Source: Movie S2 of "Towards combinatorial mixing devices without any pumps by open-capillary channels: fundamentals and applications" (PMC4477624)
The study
The authors mill open rectangular channels into PMMA plates, study how liquids move along them by capillarity, and build small devices in which solutions are brought together for reactions.

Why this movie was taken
It is the test of a biochemical reaction. There are no cells: 20 mm³ each of two solutions, an E. coli-based T7 protein expression mix (S30 premix and extract) and plasmid DNA encoding GFP in water, are deposited at two circular spots outside the view. An open channel leads from each to a rectangular mixing spot (M, sides 1 mm). The plate lies horizontal, uncovered, its channels treated with oxygen plasma. Green is GFP fluorescence, imaged with a 10x objective and colour camera at fixed exposure; brightness was scaled up afterwards. Single view: mixing spot in the centre, a channel on each side; which solution comes from which side is not stated. A title card comes first; a clock in minutes is printed (last frame 50 min); frame interval not stated. Scale bar 0.1 mm.

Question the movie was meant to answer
How does the green fluorescence in the mixing spot and channels change over time?

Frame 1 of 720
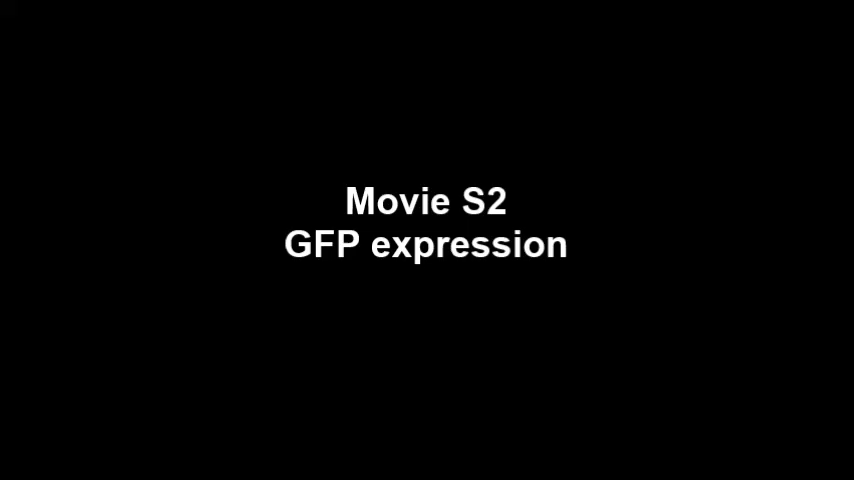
The system is gene expression without cells. An E. coli extract supplies ribosomes, tRNAs, translation factors and metabolic enzymes, and the premix adds nucleotides, amino acids and an energy source. In T7-based systems of this kind, T7 RNA polymerase transcribes the gene from its promoter, and the ribosomes translate the mRNA as it is made. The GFP chain must then fold and its chromophore must mature, a step that needs oxygen, before it fluoresces. In other cell-free reactions this puts a lag of many minutes between mixing and detectable light.

Here the machinery and its template start apart. The extract has no GFP gene to read and the plasmid has no enzymes, so neither solution should make GFP alone. Capillarity draws each along its channel to the mixing spot, where synthesis can begin; afterwards the plasmid, the machinery and finished GFP can spread by diffusion or by any residual flow, perhaps driven by evaporation from the uncovered liquid. The movie therefore tests when GFP appears, and whether it stays at the meeting place or extends into the channels.

The reaction's state cannot be judged yet: this frame is only the title card, naming GFP expression, with no channel, liquid or clock in view.

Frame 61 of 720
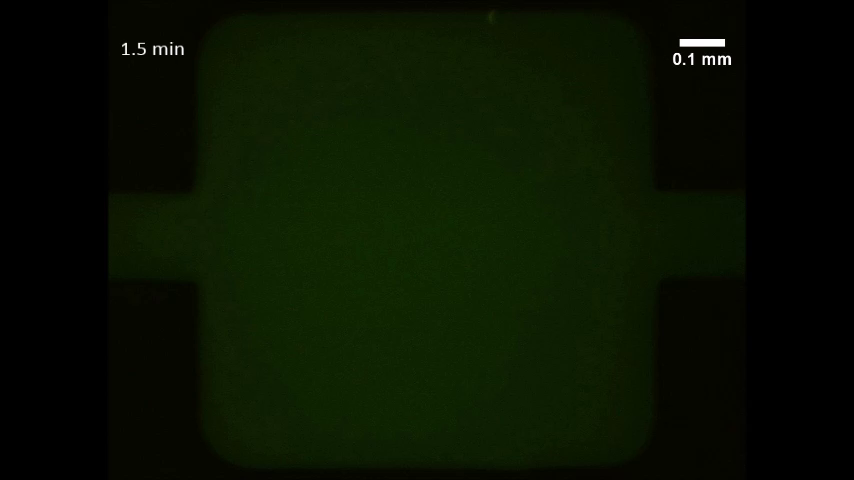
The reaction is probably still in its lag: at 1.5 min on the clock the liquid gives only a faint glow, strongest in the middle of the mixing spot and weaker toward its walls. If mixing began near time zero, which is not stated, T7 RNA polymerase and ribosomes could already be making the first mRNA and GFP chains, but few would have matured; in one E. coli extract a GFP variant took about 8 min to do so [PMC2907309]. The glow is therefore more likely background, for example from flavins in the extract or from the milled PMMA, raised by the later brightness scaling. A rise above this level would be needed to show GFP.

No bright band marks a meeting line. The left channel is slightly brighter than the right, by about 40% once the level of the dry plate is removed. That would fit extract on the left if the glow is its own fluorescence, but a small difference in channel depth or lighting could do the same. Diffusion alone would be slow here: a plasmid of several kilobases probably moves only tens of micrometres in this time, against a 1 mm spot, so any early mixing would depend mainly on the inflow.

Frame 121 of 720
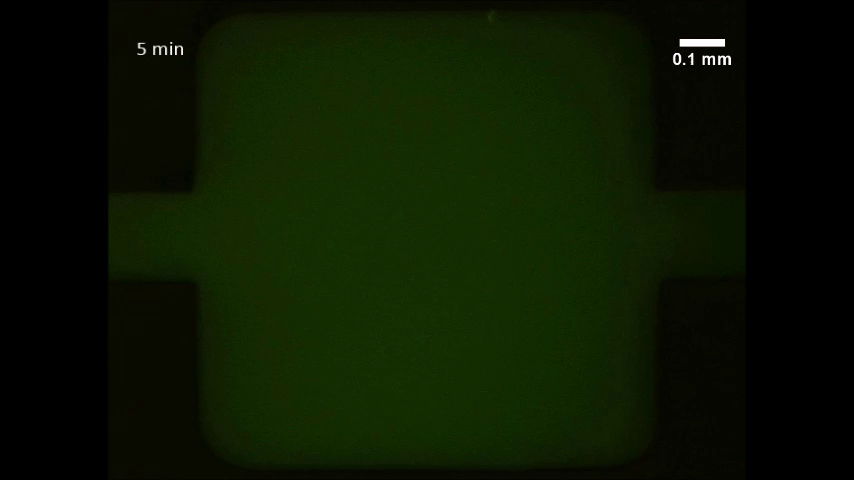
The reaction's output is still hard to tell from background: between 1.5 and 5 min the glow rises by about a quarter across the mixing spot, a small gain on a faint start. Five minutes is early for mature GFP. T7 transcription and translation of a GFP-sized chain take only a minute or so each and overlap, so chromophore maturation probably sets the pace, and only a fast-maturing GFP would show by now.

The new light also has the mixed spectrum of the first glow: its longer-wavelength part grows in step with the GFP-range part. Extra extract fluorescence, or a change in overall brightness, would look like this, whereas GFP should raise mainly its own range. A later gain confined to the GFP range would favour synthesis.

The gain is broad, with no narrow band where the solutions would meet, and the left third of the spot gains least. The left channel brightens slightly, but about half of that is shared by the dry plate beside it, so it is weak evidence for new fluorophore there. The right channel stays dim beyond its mouth. These differences are too small to say which solution each side carries.

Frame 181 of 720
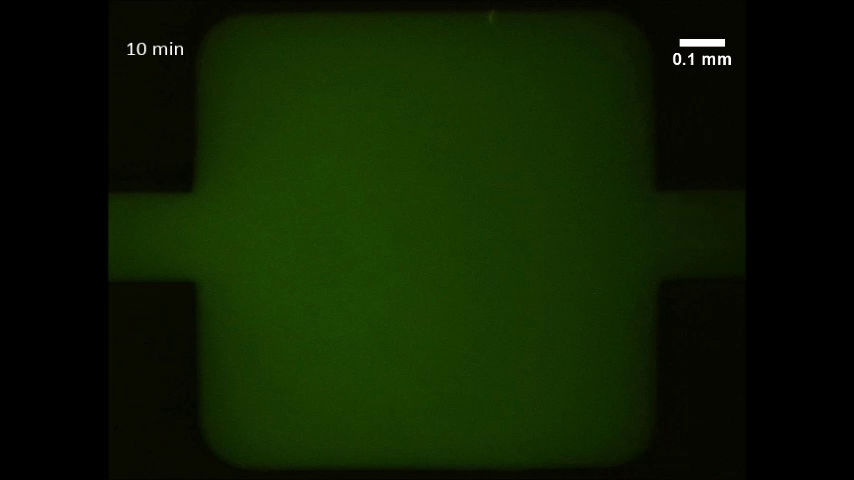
The glow in the mixing spot rises by almost half between 5 and 10 min while the dry plate does not brighten, so fluorophore is now clearly accumulating, though not all of it need be GFP. Mature GFP could be appearing by this time. However, the longer-wavelength part of the signal also rises by about half, as it would if more naturally fluorescent extract were arriving, so synthesis and inflow probably both contribute.

The gain is lopsided: it is greatest in the left half of the spot, beside the left channel's mouth, while the left channel itself gains about as much as the spot average and the right channel only a third of that. Uneven illumination cannot explain a left-right difference that grows with time. Probably extract-rich liquid is spreading in from the left. Cell-free synthesis generally needs concentrated ribosomes and energy supply but only nanomolar plasmid, so this side would also be the better place for making GFP if enough plasmid has been carried in; this remains a guess. In five minutes GFP could diffuse roughly 0.1–0.2 mm, so the breadth of the bright area fits flow or local synthesis better than spread from a narrow source.

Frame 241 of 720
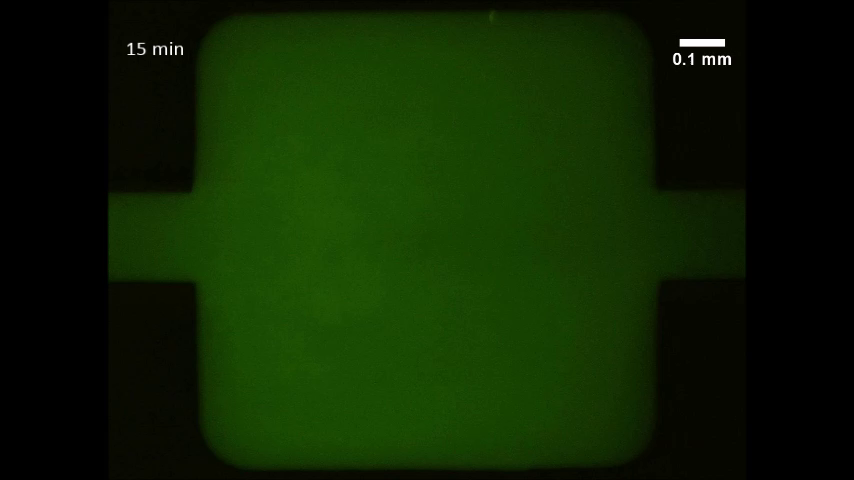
The cell-free reaction is now probably accumulating GFP: between 10 and 15 min the spot brightens by about a quarter, and this gain lies almost wholly in the GFP range while the longer-wavelength glow stays level. More extract alone would have raised both, so synthesis and chromophore maturation are now the better explanation, though fading of background could mask some inflow.

The gain is greatest in the left corners of the spot and smaller along the line joining the two channels, from the centre toward the right channel, where a faint dim streak begins to show. New GFP therefore builds up most away from the through-path, perhaps because liquid there is older, while slow flow along the axis brings GFP-poor liquid. The left channel gains only about half as much as the spot.

The right half also brightens, and the right channel gains slightly. GFP would diffuse only about 0.2 mm in five minutes, and needs an hour or more to cross the 1 mm spot, so the gain there probably includes local synthesis. The remaining left-to-right gradient suggests that reactants and product are still not evenly mixed.

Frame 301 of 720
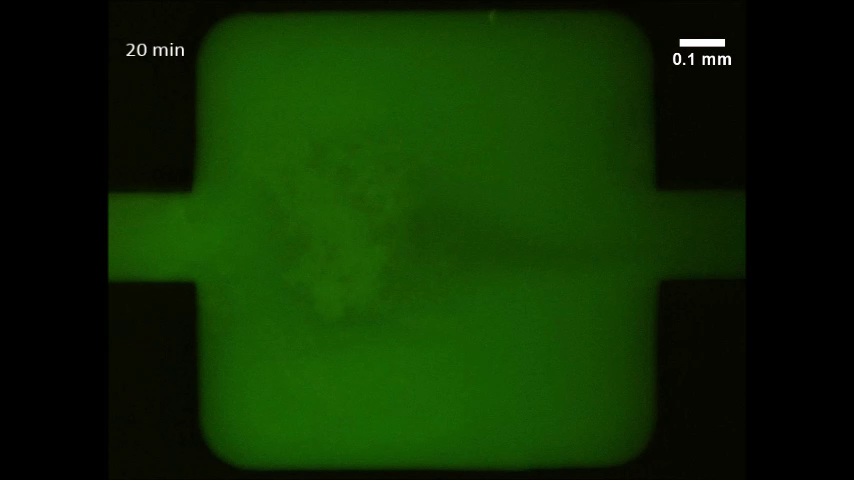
The cell-free reaction is still gaining GFP: signal rises across most of the mixing spot between 15 and 20 min, strongest in the upper-left and lower parts, so synthesis, chromophore maturation or both continue.

The product is becoming less evenly spread. A dim wedge runs from the right channel's mouth into the middle of the spot. Signal inside it has not fallen; it has simply failed to rise, and it matches the level of the liquid near the right mouth. Diffusion would blur such a feature, so slow inflow of GFP-poor liquid from the right is likely, perhaps replacing evaporated water.

The left channel brightens by more than half. Its longer-wavelength glow rises too, while that of the spot as a whole stays level, so extract-rich liquid carrying some GFP has probably moved there, and the left may be the extract side.

A mottled patch, barely hinted at before, now stands out left of centre. It also shows in the longer-wavelength range, which fits clumped extract protein better than dissolved GFP; unevenly mixed liquid is the alternative. Evaporation alone should not make it, because it would concentrate GFP as it thins the liquid.

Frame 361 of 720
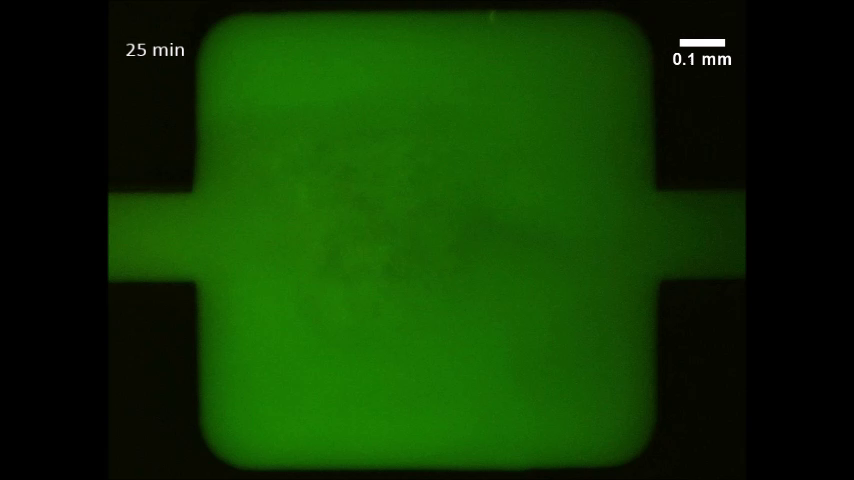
The cell-free reaction makes its largest gain so far between 20 and 25 min, about 20 units of brightness on 72, with the largest rise in the left part of the mixing spot above and below the channel axis. Ribosomes there probably still have energy and amino acids, and earlier chains are still maturing.

The left channel gains much less than the spot, and a slightly dimmer zone continues from it into the spot, between the two GFP-rich regions. Fresh, GFP-poor liquid may now be entering from the left, probably extract, since the longer-wavelength glow is strongest there, while the corners hold older liquid in which product builds up.

The dim wedge from the right has shortened and no longer reaches clearly back to its channel, so inflow from that side has probably weakened, with diffusion and new GFP filling it in. The mottled patch has changed shape and lost about a third of its contrast, which favours suspended clumps or unmixed liquid being rearranged. The right channel remains the dimmest, gaining less than half as much as the spot.

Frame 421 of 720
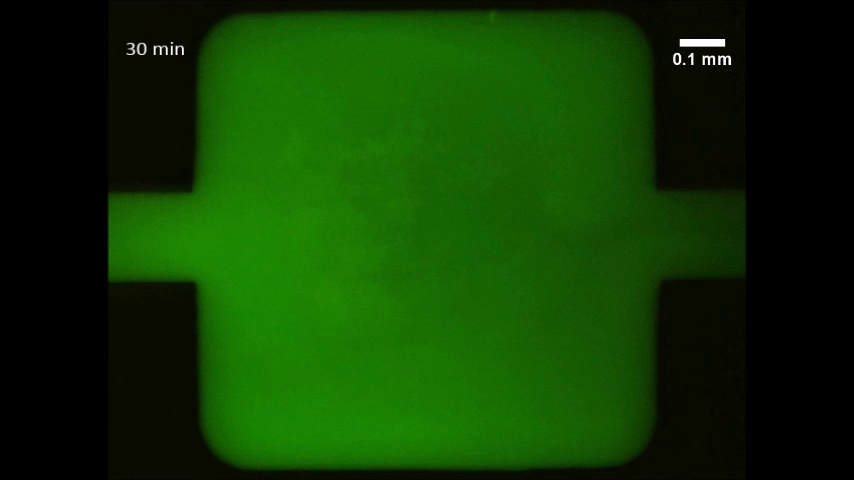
The cell-free reaction's GFP output has abruptly slowed. After gains of about 12 to 20 brightness units in each of the last four intervals, the mixing spot gains under 3 between 25 and 30 min. Energy or substrates may be running down, as is common in unfed batch reactions, or rising salt from evaporation may be inhibiting the enzymes; dilution by inflow could also hide some synthesis.

What gain remains is in the left channel and the adjoining part of the spot, while the middle and right barely change and the upper-left GFP-rich band loses its sharp lower edge. This fills in the dimmer zone that had separated the two bright regions. The channel mouth is now brighter than the richest corner, so diffusion from the spot cannot explain it. Either GFP-rich liquid has moved there, or extract and plasmid now overlap in the channel and make GFP locally. The inflow of GFP-poor liquid from the left that I suggested at 25 min evidently did not persist.

A broad dim area still spans the centre and right, extending toward the dim right channel, so GFP-poor liquid probably still enters there. The mottling has faded, though a few bright granules and a faint curved strand lie in the upper middle of the spot.

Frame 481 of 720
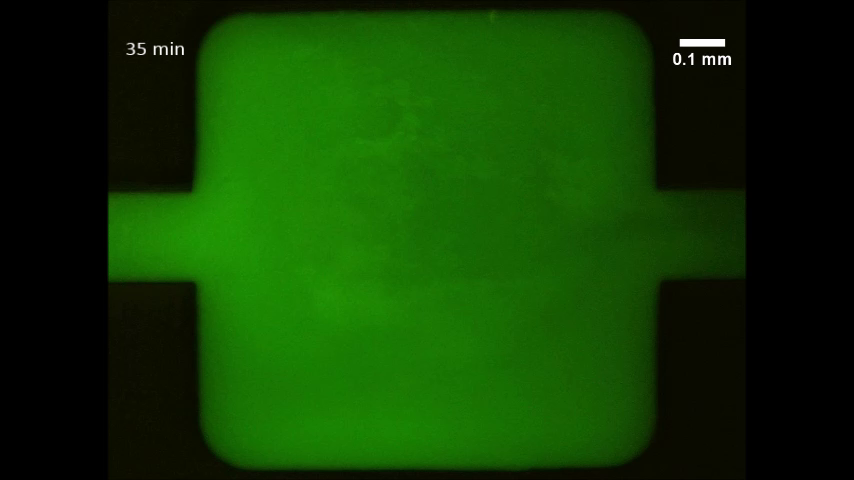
The cell-free reaction stays near its plateau: once a general rise that also lifts the dry plate is allowed for, the mixing spot gains under 2% between 30 and 35 min. Synthesis is probably slow, or balanced by dilution or bleaching.

GFP is now mainly being moved about. Signal rises beside the left channel's mouth, in the channel and in the upper-left part of the spot, and slightly through the centre, while the lower-left corner loses about a tenth of its signal. GFP is generally stable in such extracts, with none lost from one tested E. coli reaction [PMC2907309], so liquid has probably been displaced from that corner. The right half hardly changes and the right channel stays dim, consistent with GFP-poor liquid there.

The thin, curved strands in the upper middle of the spot, faint five minutes ago, now stand out in nearly the same place. Dissolved GFP would blur features only 10–20 µm wide within seconds, so these are more likely clumped extract protein or a protein-rich surface film, becoming denser or coming into focus. The fading of the mottling by 30 min was therefore poor evidence of molecular mixing.

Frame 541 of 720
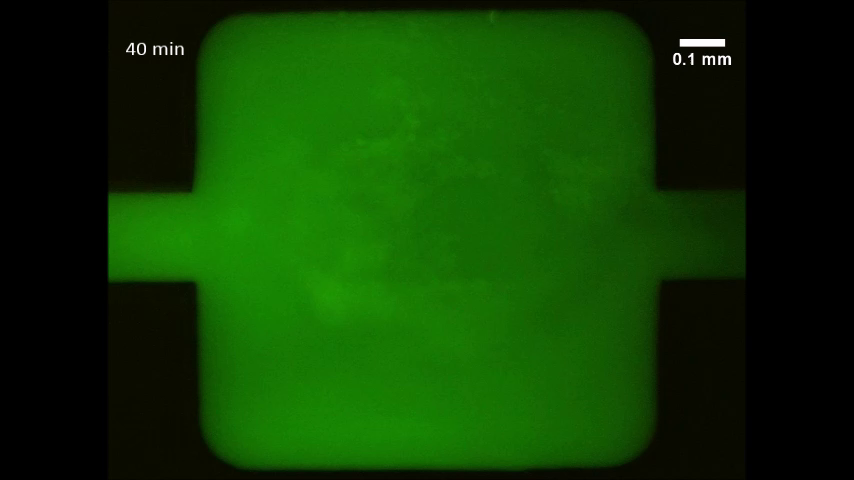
The cell-free reaction remains at its plateau. Between 35 and 40 min the mixing spot shows little overall gain, and a strip along the left wall, especially its upper part, dims while the left channel and the region around its mouth stay brightest. Energy or substrates may be exhausted, but local loss needs another cause, since GFP is generally stable in such extracts. Slow flow moving GFP-rich liquid away is likely; bleaching could contribute but should not be so local.

The longer-wavelength glow has been falling slowly since 25 min while GFP-range signal holds, so the extract's own fluorescence is probably bleaching or being diluted, and some slow GFP synthesis may be making up the difference.

The curved strands keep the same place to within a few micrometres and become more granular, and more small clumps stand out left of centre and toward the right. They are probably protein aggregates settled on the floor or held in a surface film, perhaps concentrated by evaporation. A soft, blurred bright spot also lies just inside the left mouth. The right channel remains dim: after 40 min GFP has still not evened out between the two sides.

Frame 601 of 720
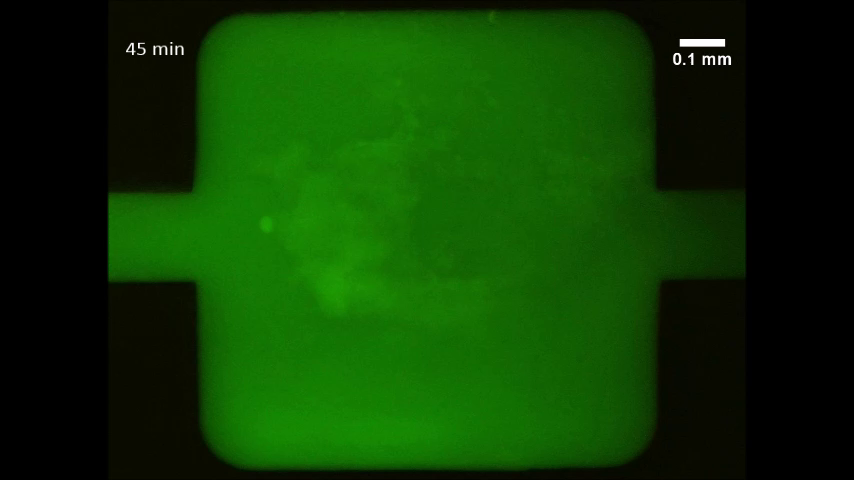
The cell-free reaction now shows no net gain: between 40 and 45 min, GFP signal falls by about 13% in the left channel and around its mouth, while the lower part of the mixing spot changes little. The plateau therefore holds, although new synthesis could be hidden by dilution. The longer-wavelength glow in the channel falls even more, so the entering liquid is probably poor in both GFP and extract fluorescence, and is perhaps replacing evaporated water. Bleaching could contribute, but alone would not be this local.

Left of centre, a patch now has a distinct, lobed edge, mainly because the liquid beside it has dimmed while the patch keeps its brightness. Dissolved GFP would soften such an edge within a minute or so, so the patch is probably aggregated protein or a surface film holding GFP or other fluorescent extract material. Its edges have sharpened while the walls have not changed focus, so it may be a surface film sinking into focus as water evaporates. The strand at its upper border stays nearly in place, suggesting that the material is held while liquid changes around it.

A sharp round body about 30 µm wide lies near the left mouth. It may be the blurred spot seen there at 40 min, now in focus and about 70 µm further in, and so a clump or droplet drifting inward with the flow.

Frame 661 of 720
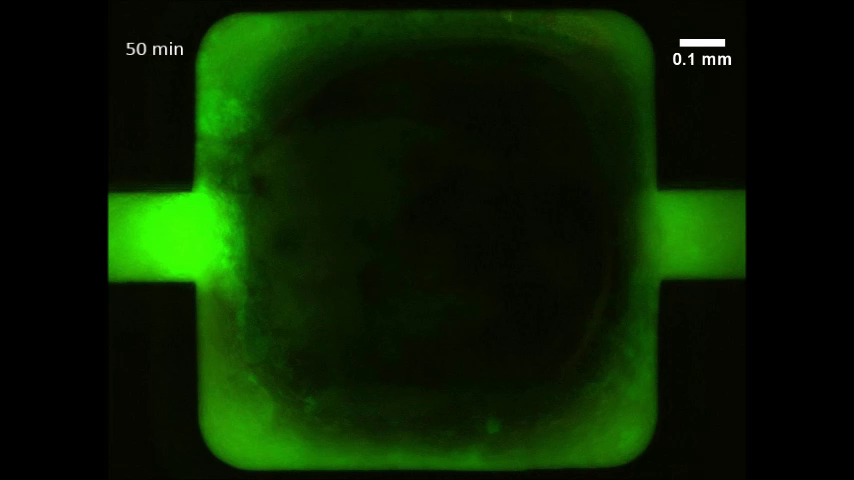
The cell-free reaction has probably been ended in most of the mixing spot by drying. Between 45 and 50 min the GFP signal collapses across the centre, where it falls almost to the level of the dry plate, but persists along the walls and corners and rises in both channels, about threefold on the right and to the camera's limit at the left mouth. Liquid has probably retreated from the open middle into the narrow channels and corners, where capillarity holds it best, carrying GFP along while evaporation concentrates it. A burst of synthesis after the plateau is unlikely, and would not empty the centre.

The right channel's brightening therefore need not mean local synthesis, and brightness no longer tracks how much GFP was made. Less than half of the total signal remains in view, so much of the GFP has probably been drawn further along the channels, although saturation at the left mouth, or self-quenching of concentrated protein, hides part of it.

The strands, lobed patch and round body can no longer be recognised, while granular material lines the inner edge of the remaining liquid, most on the left. The aggregates were thus probably swept outward with the retreating liquid. A faint residue left of centre, where the patch had been, may be protein dried in place. The retreat itself happened between two images, so its speed and path are not shown.

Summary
The system makes GFP without cells. E. coli extract supplies ribosomes and energy, T7 RNA polymerase transcribes the plasmid's gene, and the new protein must fold and mature its chromophore before it fluoresces. Capillarity brings the two solutions together at the mixing spot, which is shown as one image about every five minutes. At 1.5 min the glow was faint, probably background. It rose by 5 and 10 min, most toward the left by 10 min, but the longer-wavelength glow rose with it, so inflowing extract probably contributed. From 10 min the gain lay almost wholly in the GFP range, best explained by synthesis, and it was largest between 20 and 25 min. It then slowed abruptly: the spot gained only a few percent after 25 min and nothing net by 45 min. Exhausted energy or substrates, or rising salt, could explain this, though flow could hide some synthesis. Product stayed uneven: the right channel remained dim, and shifting dim zones suggested slow flow of GFP-poor liquid. By 50 min the centre had gone dark while corners and channels stayed or became bright, probably because liquid retreated there as the uncovered spot dried.

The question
Fluorescence in the mixing spot rose almost fourfold above the dry plate's level from 1.5 to 25 min (frames 61 to 361), then stayed nearly level to 45 min (frames 421 to 601). The left channel brightened unevenly, surging by 20 and 30 min and dipping at 45 min; the right stayed dim. At 50 min (frame 661) the spot's centre lost its signal and both channels brightened sharply. The movie shows this time course clearly, but answers only partly whether it reflects GFP synthesis: it includes no plasmid-free control, and flow moves product. The change in spectrum after 10 min supports GFP but is not a substitute for that control. The last change probably reports drying and concentration, so it should not be read as expression.

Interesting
1. GFP stays lopsided for 45 min, brighter on the left. The longer-wavelength glow is also stronger there and rose in the left channel at 20 min, so the left may be the extract side. The asymmetry is clear; its cause is a guess. Swapping the inlets, adding an inert tracer dye and labelling the plasmid would test this.

2. Mottling appears by 20 min, curved strands show faintly by 30 min and clearly by 35 min, and a lobed patch stands out by 45 min; none can be recognised at 50 min. The strands hold their place and the patch edges sharpen late, which may mean a protein film at the air surface sinking into focus. I am fairly confident this is not dissolved GFP, but unsure what it is. Plasmid-free extract, brightfield or confocal sectioning, and a humid chamber or added surfactant would test this.

3. Gain stops growing after 25 min, well before the centre dries. Exhausted substrates, rising salt from evaporation or dilution could each limit synthesis; my confidence in any one is low. Covering the liquid with humid air, running a sealed tube reaction in parallel, and measuring mRNA with a fluorescent aptamer would show which matters.

